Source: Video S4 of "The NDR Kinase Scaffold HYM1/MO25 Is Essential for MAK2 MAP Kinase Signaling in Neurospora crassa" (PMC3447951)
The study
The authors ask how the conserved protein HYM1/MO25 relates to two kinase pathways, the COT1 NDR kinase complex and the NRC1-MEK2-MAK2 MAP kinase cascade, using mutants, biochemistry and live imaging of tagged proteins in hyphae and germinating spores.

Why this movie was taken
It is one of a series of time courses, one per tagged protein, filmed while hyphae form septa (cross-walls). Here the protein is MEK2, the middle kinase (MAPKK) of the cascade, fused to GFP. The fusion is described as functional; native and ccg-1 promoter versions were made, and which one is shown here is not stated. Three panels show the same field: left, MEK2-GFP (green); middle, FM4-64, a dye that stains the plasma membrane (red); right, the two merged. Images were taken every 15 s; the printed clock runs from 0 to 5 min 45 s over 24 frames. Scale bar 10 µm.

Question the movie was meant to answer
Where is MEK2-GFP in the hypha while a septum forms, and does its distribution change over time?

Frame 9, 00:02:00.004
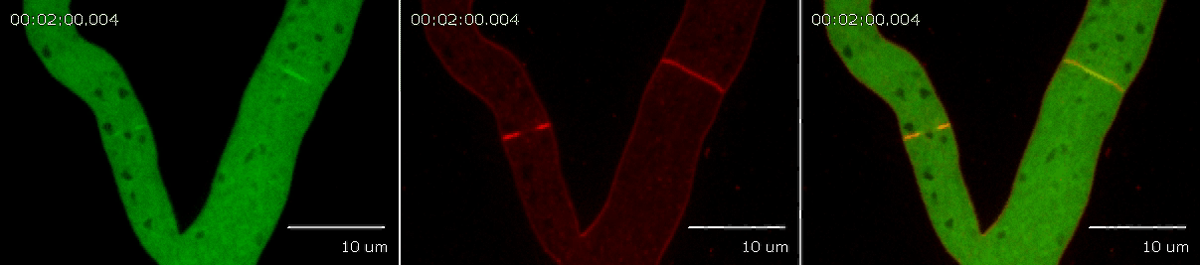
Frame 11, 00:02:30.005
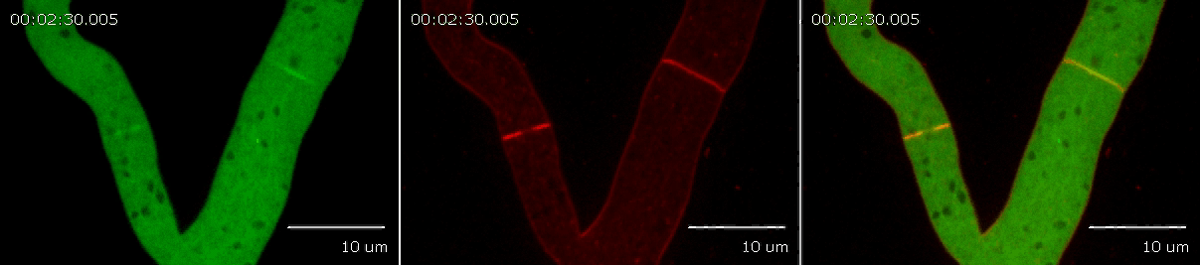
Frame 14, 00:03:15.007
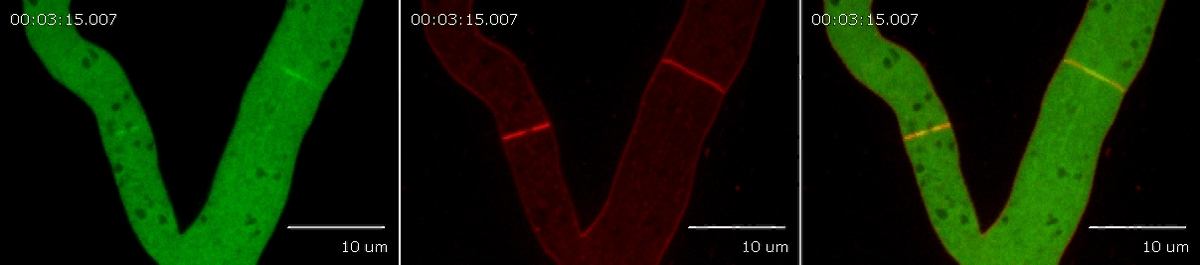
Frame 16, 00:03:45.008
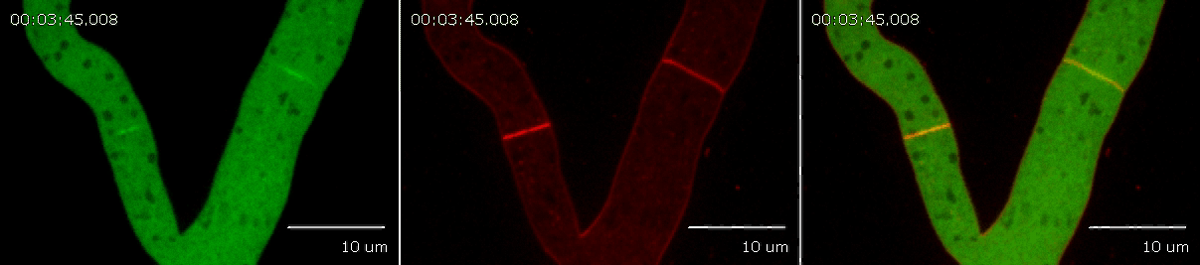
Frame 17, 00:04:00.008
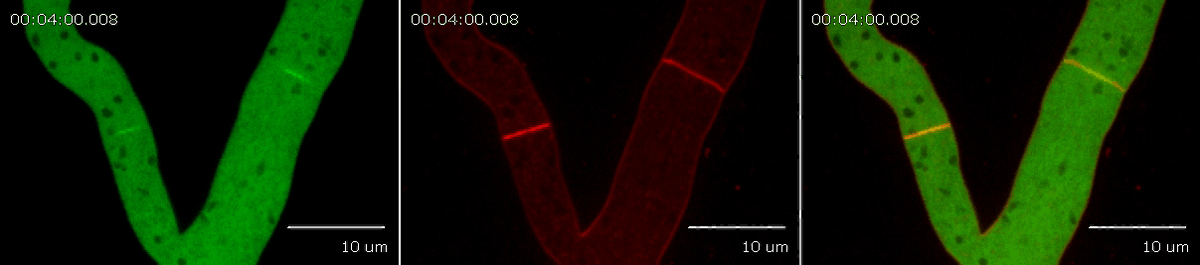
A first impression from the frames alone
MEK2 seems to switch from travelling with the edge to being left behind on the plate partway through constriction. Seen: early MEK2 spots move inward with the FM4-64 stubs. By 2:30 the line on the inner-wall side has withdrawn from the outer membrane, although FM4-64 there stays bright. From about 2:00 distinct lines build up. They fuse by 3:45 and cover about the middle 2 µm to the end, so MEK2 deposited late is not lost. Known: actin, myosin and formin leave finished Neurospora septa, while BUD-4 stays on the inner half (PMC4011870). Inference: MEK2 may be handed from the constricting ring to a plate-bound anchor when the opening is about 2 µm wide. This adds a transition time to the BUD-4-like end pattern already noted.

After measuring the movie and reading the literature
MEK2 lingers near the pore; switch unproven
As a new cross-wall closes in a Neurospora hypha, MEK2-GFP follows the closing edge, fades from the outer wall and remains on about the middle 2 µm, but the movie cannot tell a sudden hand-over from a gradual change or from a strip that simply follows the edge.

The test that would decide the first reader's claim has little power here, and that comes first. When I simulated a true step at a 2 µm opening with this movie's noise, the analysis called it a step in 1 of 15 runs and a gradual change in 13. A step is therefore neither shown nor excluded.

What is seen is clear enough. In the one new MEK2 septum, MEK2-GFP rides with the ingrowing membrane, fades from the outer wall while FM4-64 there stays bright, and remains over roughly the middle 2 µm. Drift is nil, and signal rises at the centre while it falls outside.

The reported moment of change is not visible as a break. On the left the outer limit of the line advances from 1.65 µm at frame 9 to 2.37 at frame 18. But the right limit stalls at frames 13-15, before the edge has finished, and the line widens during final closure. These last two points speak against my first view that a strip of fixed width explains everything.

With equal amplitude terms, uniform loss fits worst in 4 of 4 modelled septa (MEK2, HYM1, MAK2, COT1). Thus the reader's second refutation, the same fraction left behind throughout, is not what the data look like. For MEK2 a 0.9 µm strip tied to the edge and a gradual fall in loss towards the pore tie; the step is worse by 26 BIC although its best threshold is 2.0 µm. In the sister septa the strip wins 0 of 3, gradual loss 2 of 3, the step 1 of 3, and the last is the poorly aligned MAK2 movie. Step thresholds are 1.6-3.1 µm, not a common 2 µm, although all lie at 0.35-0.44 of septum width. HYM1 keeps narrowing after closure, which argues against a fixed lock.

Nothing here tests an anchor, a hand-over from the ring, or BUD-4. The source paper already gives the main sequence: constricting ring, then accumulation round the pore; Fig 5A shows the finished central line. It does not measure loss along the wall. BUD-4, which ends and stays on the inner half, is the nearest published match, with BUD-6 and several septation kinases close behind. MEK2 joins a known class; only the unequal loss along the wall is added, from one septum. FRAP or raw kymographs comparing equal ages at different depths, across many septa, would decide between the three readings.

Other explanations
1. Step (first reader). For: best threshold here is 2.01 µm; right boundary stalls late; best in MAK2 (-2109.5 vs graded -2098.9) and within 3 BIC of graded in HYM1 (-614.1 vs -617.1). Thresholds 2.0, 2.45, 3.1 and 1.6 µm (MEK2, HYM1, MAK2, COT1) are 0.35-0.44 of septum width, a coincidence noticed afterwards. Against: 26 BIC worse than band/graded for MEK2 and 12 worse for COT1; never chosen in 60 frame bootstraps, but a check shows that test has almost no power for a step; left boundary keeps moving. 0.25.
2. Strip tied to edge. For: ties best for MEK2; simulated strip recovered 15 of 15, and a true step imitates it in only 1 of 15. Against: loses in HYM1 (-549 vs -617), MAK2 (-1987 vs -2110), COT1 (-1764 vs -1786); width grows at final closure. 0.25.
3. Graded loss. For: best in HYM1 and COT1, ties for MEK2. Against: loses to step in MAK2; also absorbs true steps, so its success is weak evidence for gradualness. 0.4.
4. Wall displacing cytosolic GFP, dark organelles, deconvolution. May deepen left loss; organelle pixels masked; bright HYM1 shows the same. 0.1.
5. Bleaching or drift: rejected.

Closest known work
Nearest: PMC4011870 (opened by passages): BUD-4 forms an edge ring, ends on the inner half of the septum and remains; tropomyosin, myosin, formin and fimbrin disappear. Same end pattern; differs in protein, and no loss rates or change point in passages read.
PMC3265482 (opened by passages): BUD-6 follows the edge, concentrates round the pore, persists over 4 h.
PMC3804505 (opened by passages): DBF-2, SID-1, CDC-14 rings constrict and remain at the pore.
PMC3998894 (opened by passages): COT-1 arrives 0:39 after constriction starts and labels the mature pore.
PMC4238974 (opened by passages): MEK-2-mCherry at septa with and without HAM-5; no closure time course in passages read.
Left as new: only the measured unequal loss of MEK2 along one septum, alike in HYM1, MAK2 and COT1.

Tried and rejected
Models in checks used unequal amplitude laws and a uniform-decay fit that failed; replaced by a check. For the bottom HYM1 septum the non-band models could not describe growth after closure, so it is not counted. First multi-movie trace missed the new MEK2 septum; its rows in a check are discarded. COT1 bottom septum too faint and at the image edge; NRC1 too faint early to model; MAK2 old septum moves in frames 1-6. MAK2 kymograph and late opening estimates are unreliable. End FWHM is not a fixed length: 1.2-3.1 µm, 0.21-0.36 of width, over eight septa. HYM1 top keeps narrowing after closure (left 1.73 to 1.28 µm), against locking; MEK2 shows no secure trend.

